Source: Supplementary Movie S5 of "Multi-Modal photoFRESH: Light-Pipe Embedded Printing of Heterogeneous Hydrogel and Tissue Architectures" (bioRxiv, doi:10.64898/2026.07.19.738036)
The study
The authors print gelatin methacryloyl (GelMA) scaffolds by moving a fiber-optic light-pipe through a photocrosslinkable support bath. Print speed sets the light dose. Scaffolds are placed in PDMS molds with two posts and seeded with mouse C2C12 myoblasts in collagen gel, forming engineered skeletal muscle.

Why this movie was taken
It belongs to a comparison of scaffolds with two domains, each printed at 20 mm/min (F20, called stiff) or 35 mm/min (F35, called soft): F20-F20, F35-F20 and F35-F35. Constructs are filmed after removal of one post, under 1 Hz electrical field stimulation. Images are greyscale; the paper uses calcium imaging on these constructs, but the signal in this movie is not stated. The first and last frames appear to show different constructs, so the file probably joins several clips; their order is not known. No clock is visible in those frames. Scale bar 1000 µm.

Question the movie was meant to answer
How does each construct behave under pacing, and does this differ between constructs or between regions of one construct?

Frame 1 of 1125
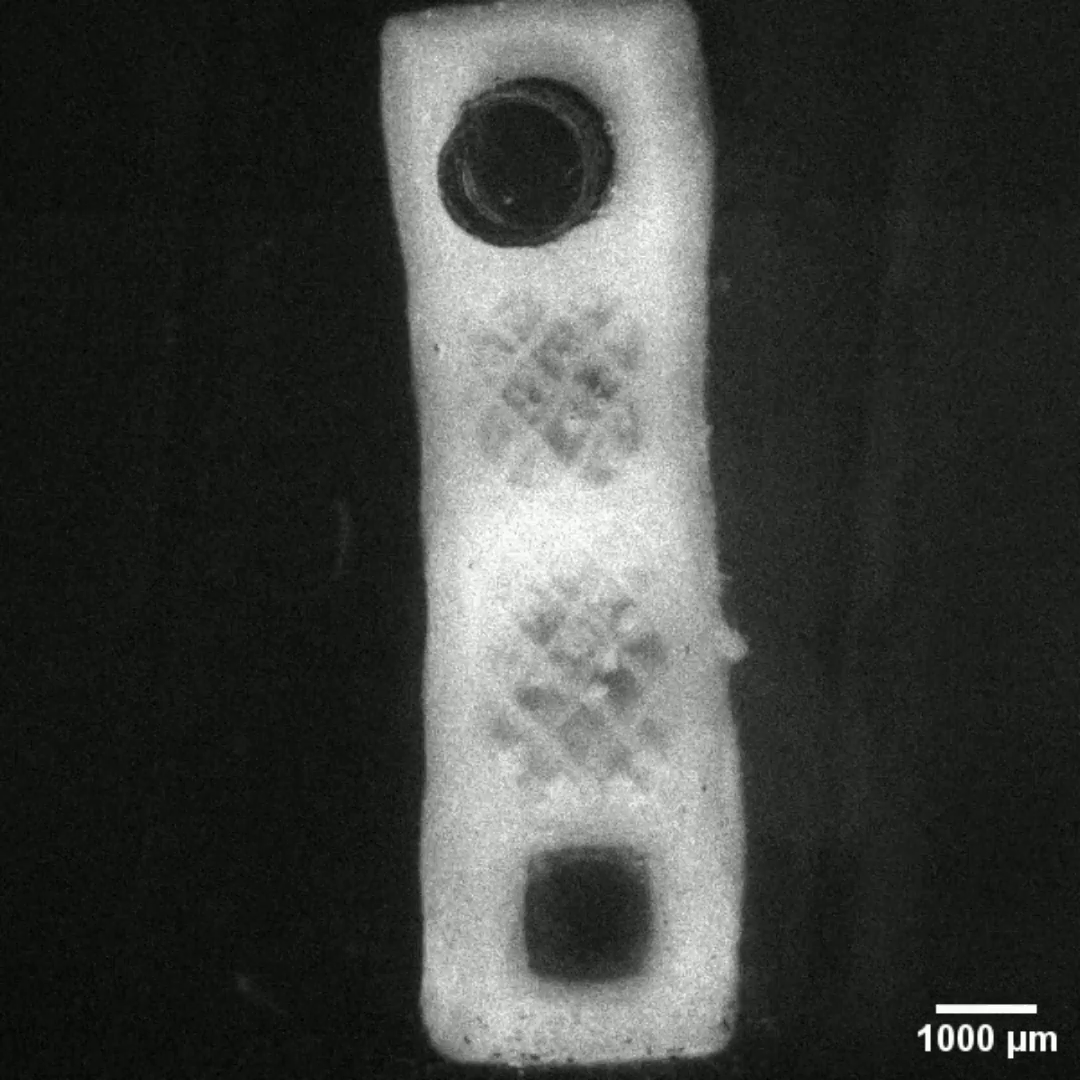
This is a strip of engineered skeletal muscle about 10 mm long: C2C12 cells in collagen around a GelMA scaffold with two printed domains, probably the two lattice patches between the end holes. In such cultures, myoblasts fuse into myotubes and compact the collagen, and posts provide tension that helps align them. The strip's slightly narrowed middle fits that compaction, though individual myotubes cannot be resolved.

In skeletal muscle generally, each field pulse depolarises the myotube membrane. Voltage-sensing calcium channels then open ryanodine receptors, the sarcoplasmic reticulum releases calcium, and actomyosin shortens until SERCA pumps the calcium back. At 1 Hz, this should give separate twitches rather than a fused contraction. The round hole seems to hold the remaining post and the square one looks vacated, so the square-hole end should be free to move toward the anchor. The test is whether stiff and soft domains shorten differently under the same pacing: a stiffer scaffold should resist the same cell force more.

The strip is intact and nearly straight, but one frame cannot tell rest from mid-twitch. The similar look of the lattices does not reveal their stiffness. If the signal is a calcium dye, the bright tissue around them may reflect cell density, thickness or loading as much as calcium activity.

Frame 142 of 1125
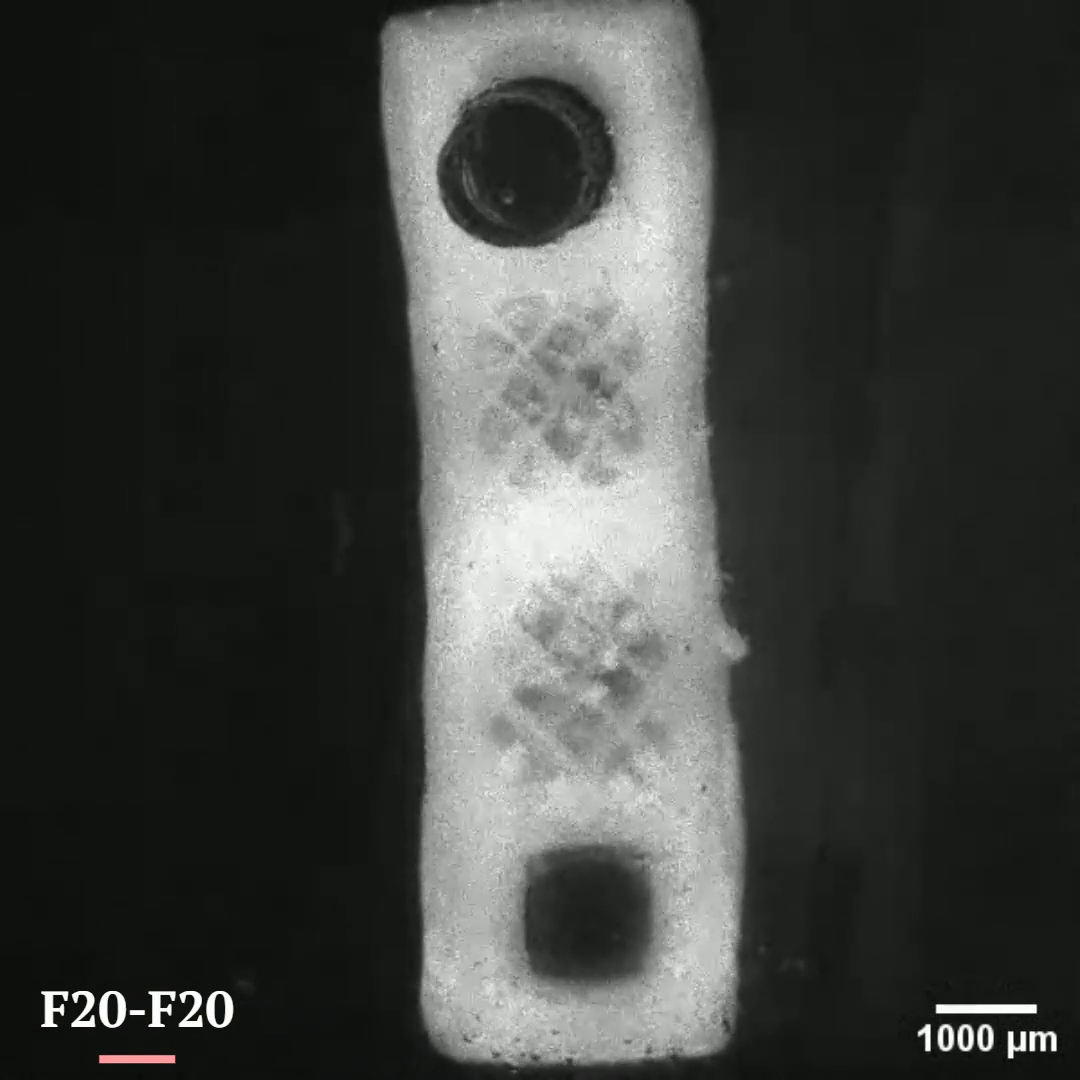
The F20-F20 muscle answers every pulse with a small, complete twitch. Both domains got the slower, higher-dose print and are nominally stiff, so the construct is a uniform reference. Its signal jumps about 2% within some two frames near 11, 41, 73, 103 and 133, and the free square-hole end moves about 30 µm toward the post each time, then is nearly back within six to eight frames. The spacing of about 30 frames fits 1 Hz pacing at roughly 30 frames per second.

This is probably calcium release and reuptake driving actomyosin. The brightening is stronger along the margins (about 3%) than in the core, and appears beside the post, where tissue barely moves, so shortening alone would not produce it. Frame 142 shows the muscle at rest between beats.

Movement grows steadily from a few micrometres at the post to about 9 µm in the near lattice, 15 µm between the lattices and 23 µm in the far one. Both stiff domains therefore share the shortening, which totals only about 0.4%. Frequent pulses without fusion suit C2C12 myotubes, which follow 1 Hz pulses one-to-one in culture [PMC3534077].

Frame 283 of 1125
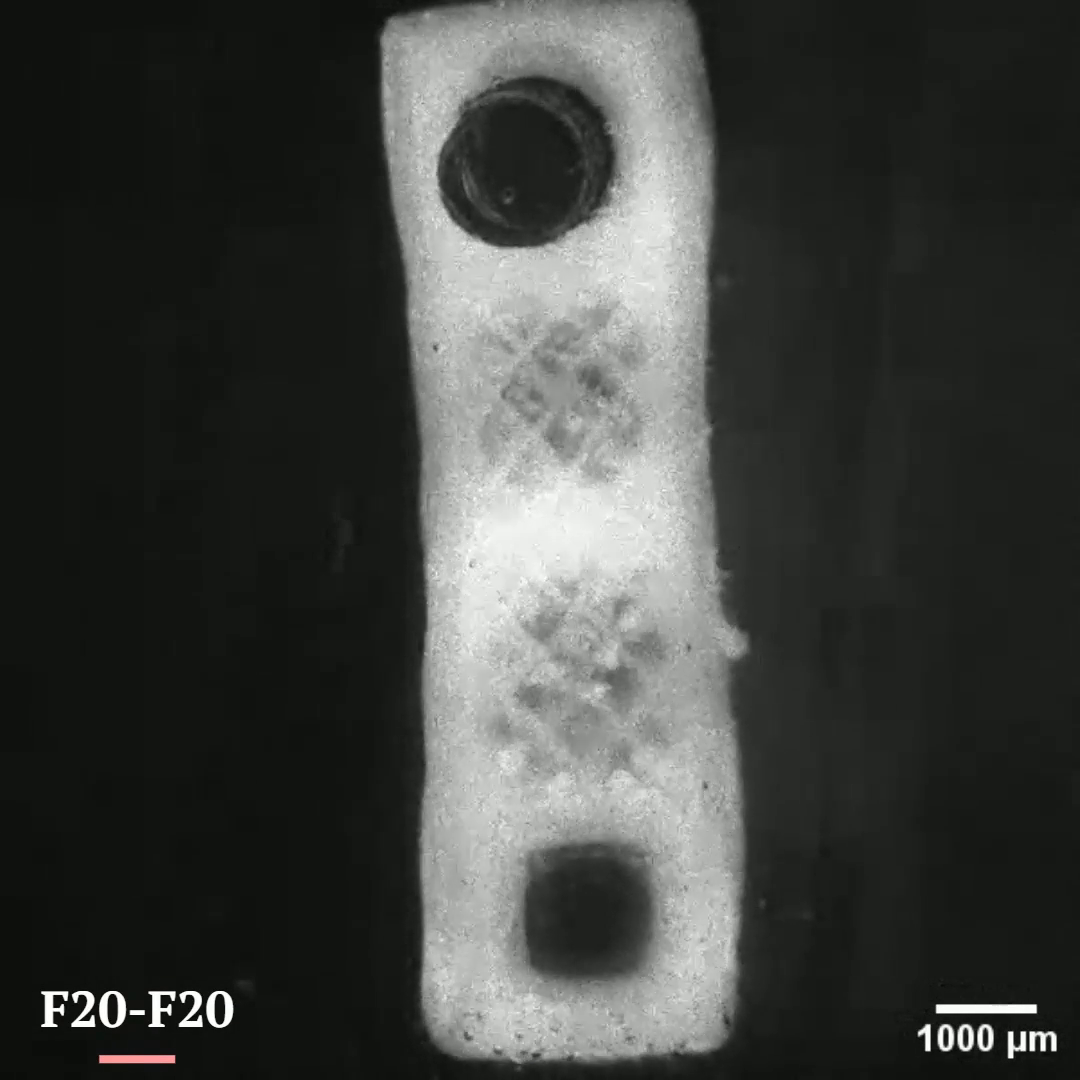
The F20-F20 muscle keeps beating one-to-one, and frame 283 catches it contracted. Its signal rises about 2% near frames 163, 193, 223, 253 and 283, exactly 30 frames apart, and with each rise the free end is pulled roughly 27–33 µm toward the post. No beat is dropped and the twitches neither grow nor fade, so excitation and force are steady.

Twitch movement increases almost evenly along the strip: about 9 µm in the lattice beside the post, 17 µm in the span between lattices and 23 µm in the far lattice. The cell-rich span therefore shortens too, in series with the two printed domains. Two stiff domains that shorten equally are what a uniform scaffold should give.

The resting position of the free end has moved only about 5 µm closer to the post over these beats, so each twitch is nearly fully reversed by elastic recoil. Small amplitude could mean that dense GelMA resists the cells, or that fewer or less mature myotubes pull; displacement alone cannot separate these.

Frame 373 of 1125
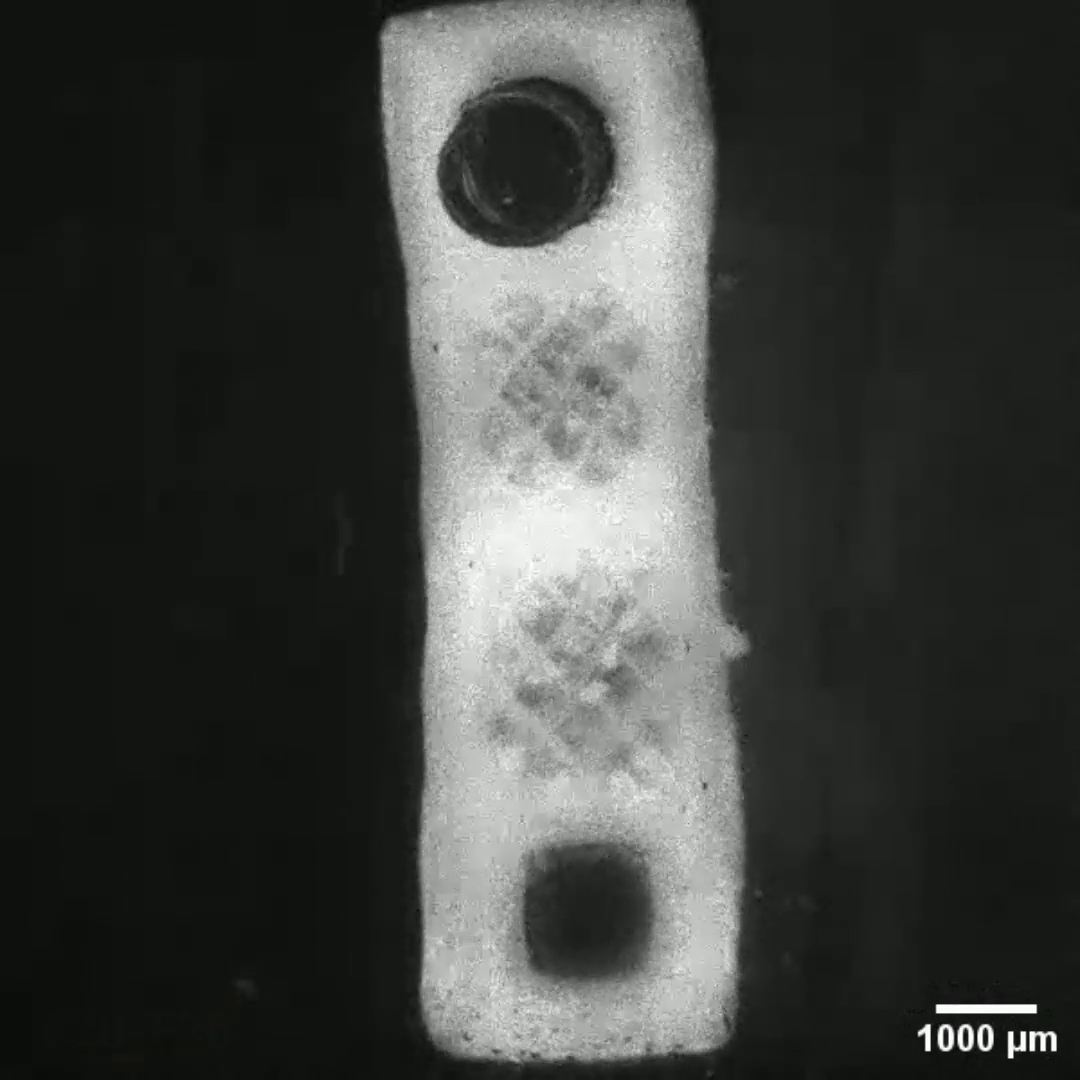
The F20-F20 muscle twitches again at about 313, 343 and 373, so frame 373 shows it at the height of a contraction rather than at rest. The signal has just risen about 2%, and the free end sits roughly 25–30 µm closer to the post. The movement is only about 0.3% of a strip some 10 mm long, so it is easily overlooked by eye.

The beat stays regular from the start of the clip: thirteen responses at near-constant spacing, with stable amplitude. The myotubes are thus excitable and coupled to contraction in a fully stiff scaffold. The restraint on shortening, rather than missed excitation, is the feature to explain. The signal rise is also small, though, so weaker or sparser calcium release may contribute beside the matrix.

Between beats the free end rests only about 10 µm closer to the post than at the start, a slight creep. The label is near the end of this construct's share of the file, leaving a small, regular twitch as the baseline for constructs with soft domains.

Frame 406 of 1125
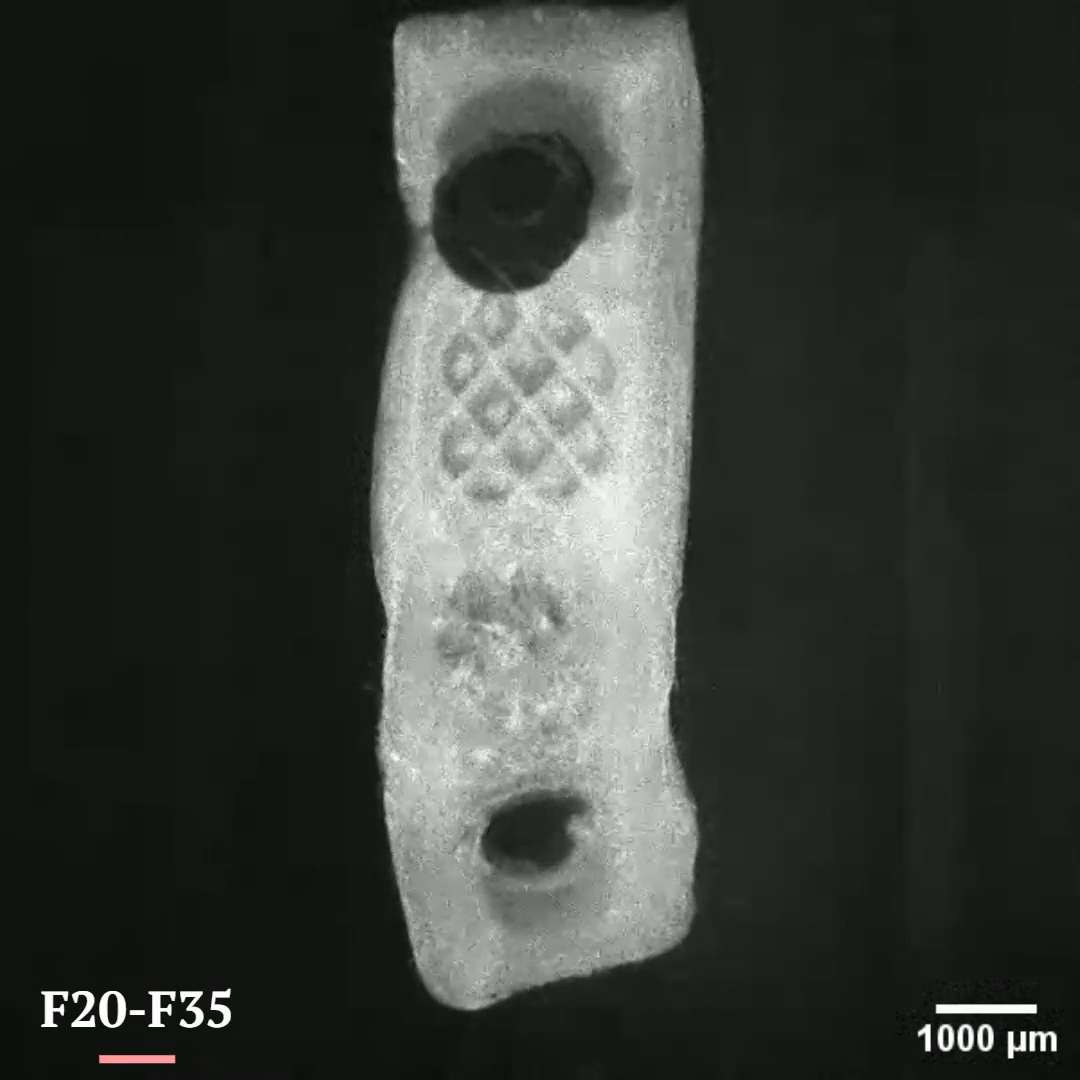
This is a different construct, labelled F20-F35, so the jump in shape is between tissues, not a contraction. It joins a stiff and a soft domain, allowing a within-tissue comparison. If the label reads from the anchored end, the crisp lattice beside the post is the stiff domain, and the patchy one near the free end is the soft domain, where lightly crosslinked GelMA may have been deformed by cells.

The free end is oblique and its vacated hole is a small oval, suggesting that cell traction compacted the collagen unevenly before filming.

The muscle twitches around frame 401. Its signal rises nearly 8% in about two frames, brightest in lengthwise streaks along the margins, and the vacated hole is pulled some 60 µm toward the post by 403, about twice the F20-F20 movement. Both have almost recovered by 407, so frame 406 catches late relaxation. Tissue beside the crisp lattice shifts about 12 µm, the patchy lattice about 40 µm. The signal peaks about two frames before the displacement, as calcium release preceding force would. The sequence supports a paced calcium transient and argues against flicker or compression.

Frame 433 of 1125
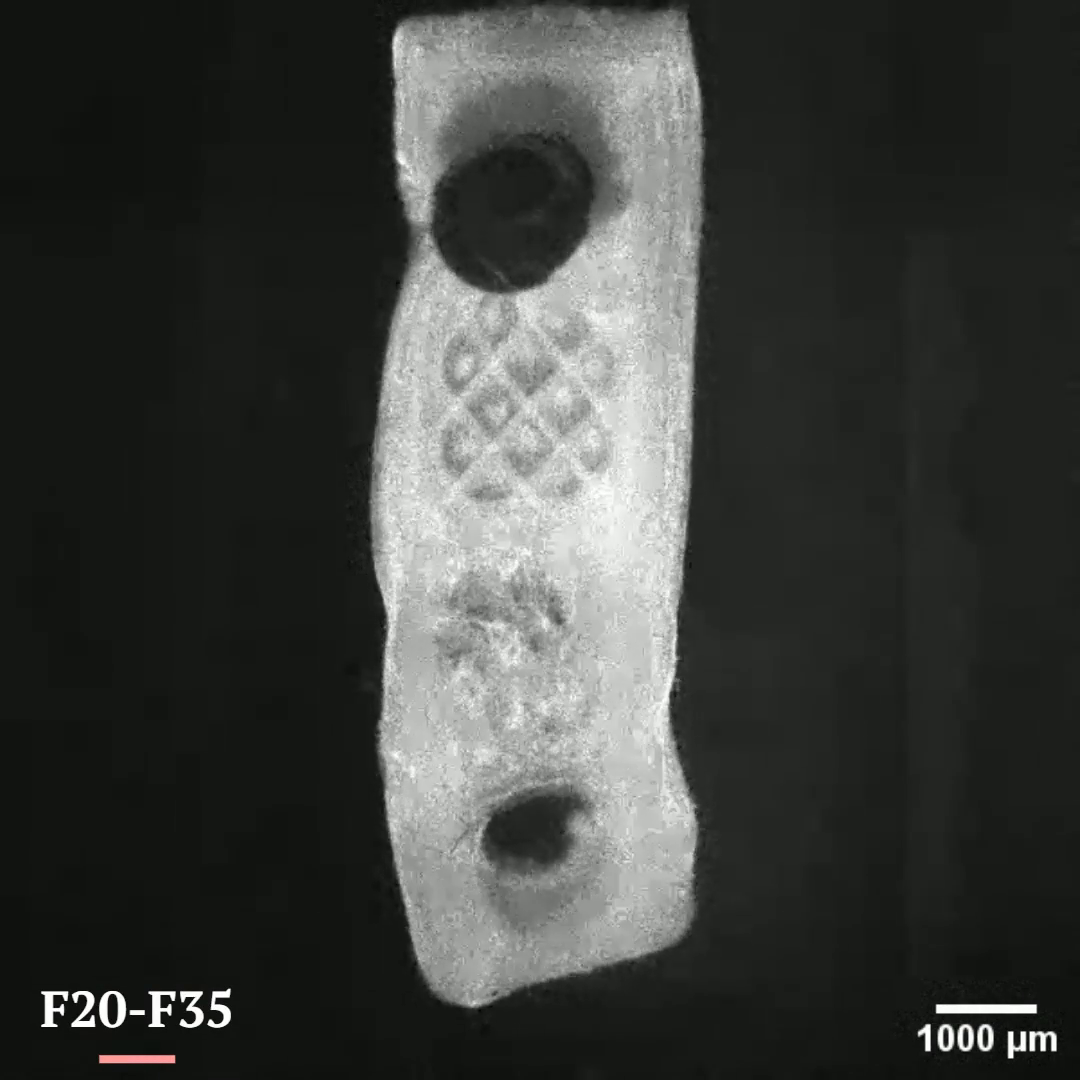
The F20-F35 muscle answers the next pulse, and frame 433 catches both calcium and contraction. The signal begins to rise at 431 and peaks at 433, some 32 frames after the flash at 401. It brightens most along both margins beside the post, roughly 12–20%, but only a few per cent in the core, while the bath changes little. Fine lengthwise streaks suit aligned myotubes along tensioned edges.

At 433 the vacated hole and the free tip sit about 55–60 µm closer to the post, far above the few micrometres of scatter at rest, and tissue around the post itself hardly moves. This rules out a codec refresh or a lamp change as the whole explanation: the strip really shortens, by about 1% between post and hole.

The shortening is uneven. The patchy lattice compresses by more than 1% of its length, whereas the crisp lattice beside the post compresses by roughly 0.4%. That fits the softer domain yielding more to the same pull, if the patchy lattice is F35.

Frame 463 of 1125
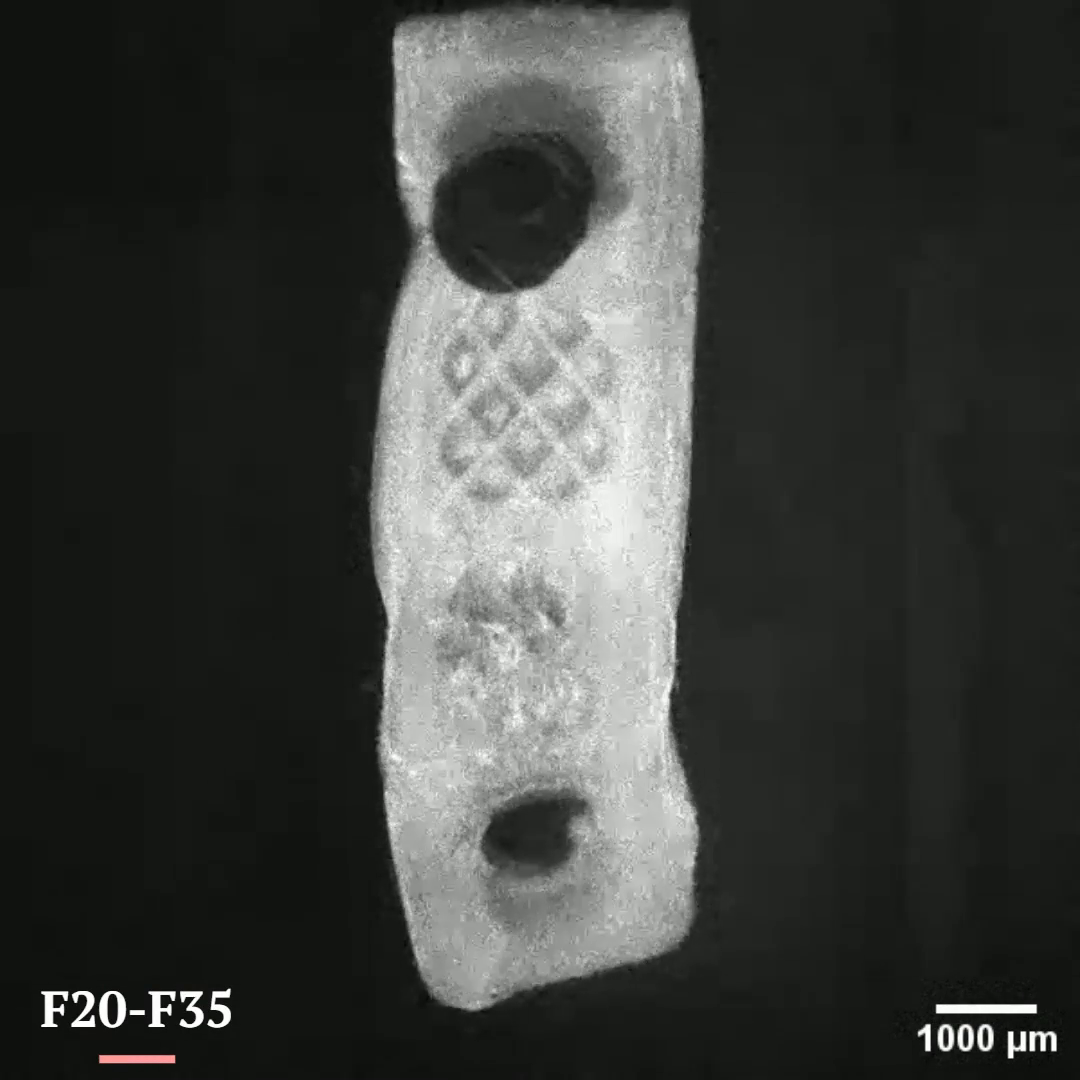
The myotubes complete one calcium and twitch cycle here and begin another. After 433 the signal loses most of its rise within about four to six frames, as expected if SERCA pumps calcium back into the sarcoplasmic reticulum. The free end is nearly back by 439, and the muscle then rests until about 461.

At 463 the signal has jumped to near its peak, with streaks again along the margins beside the post. The vacated hole has moved only about 20 µm toward the post so far, a third of its full pull, which it reaches two frames later. Signal rise thus leads shortening by roughly 0.07 s at about 30 frames per second, the order expected if calcium release triggers force.

Three beats at about 401, 433 and 463 match 1 Hz pacing without a dropped response. Because a measured pull accompanies each flash, regular video-codec refreshes no longer explain the rhythm. Tissue around the crisp lattice moves least, and displacement increases steeply through the patchy one.

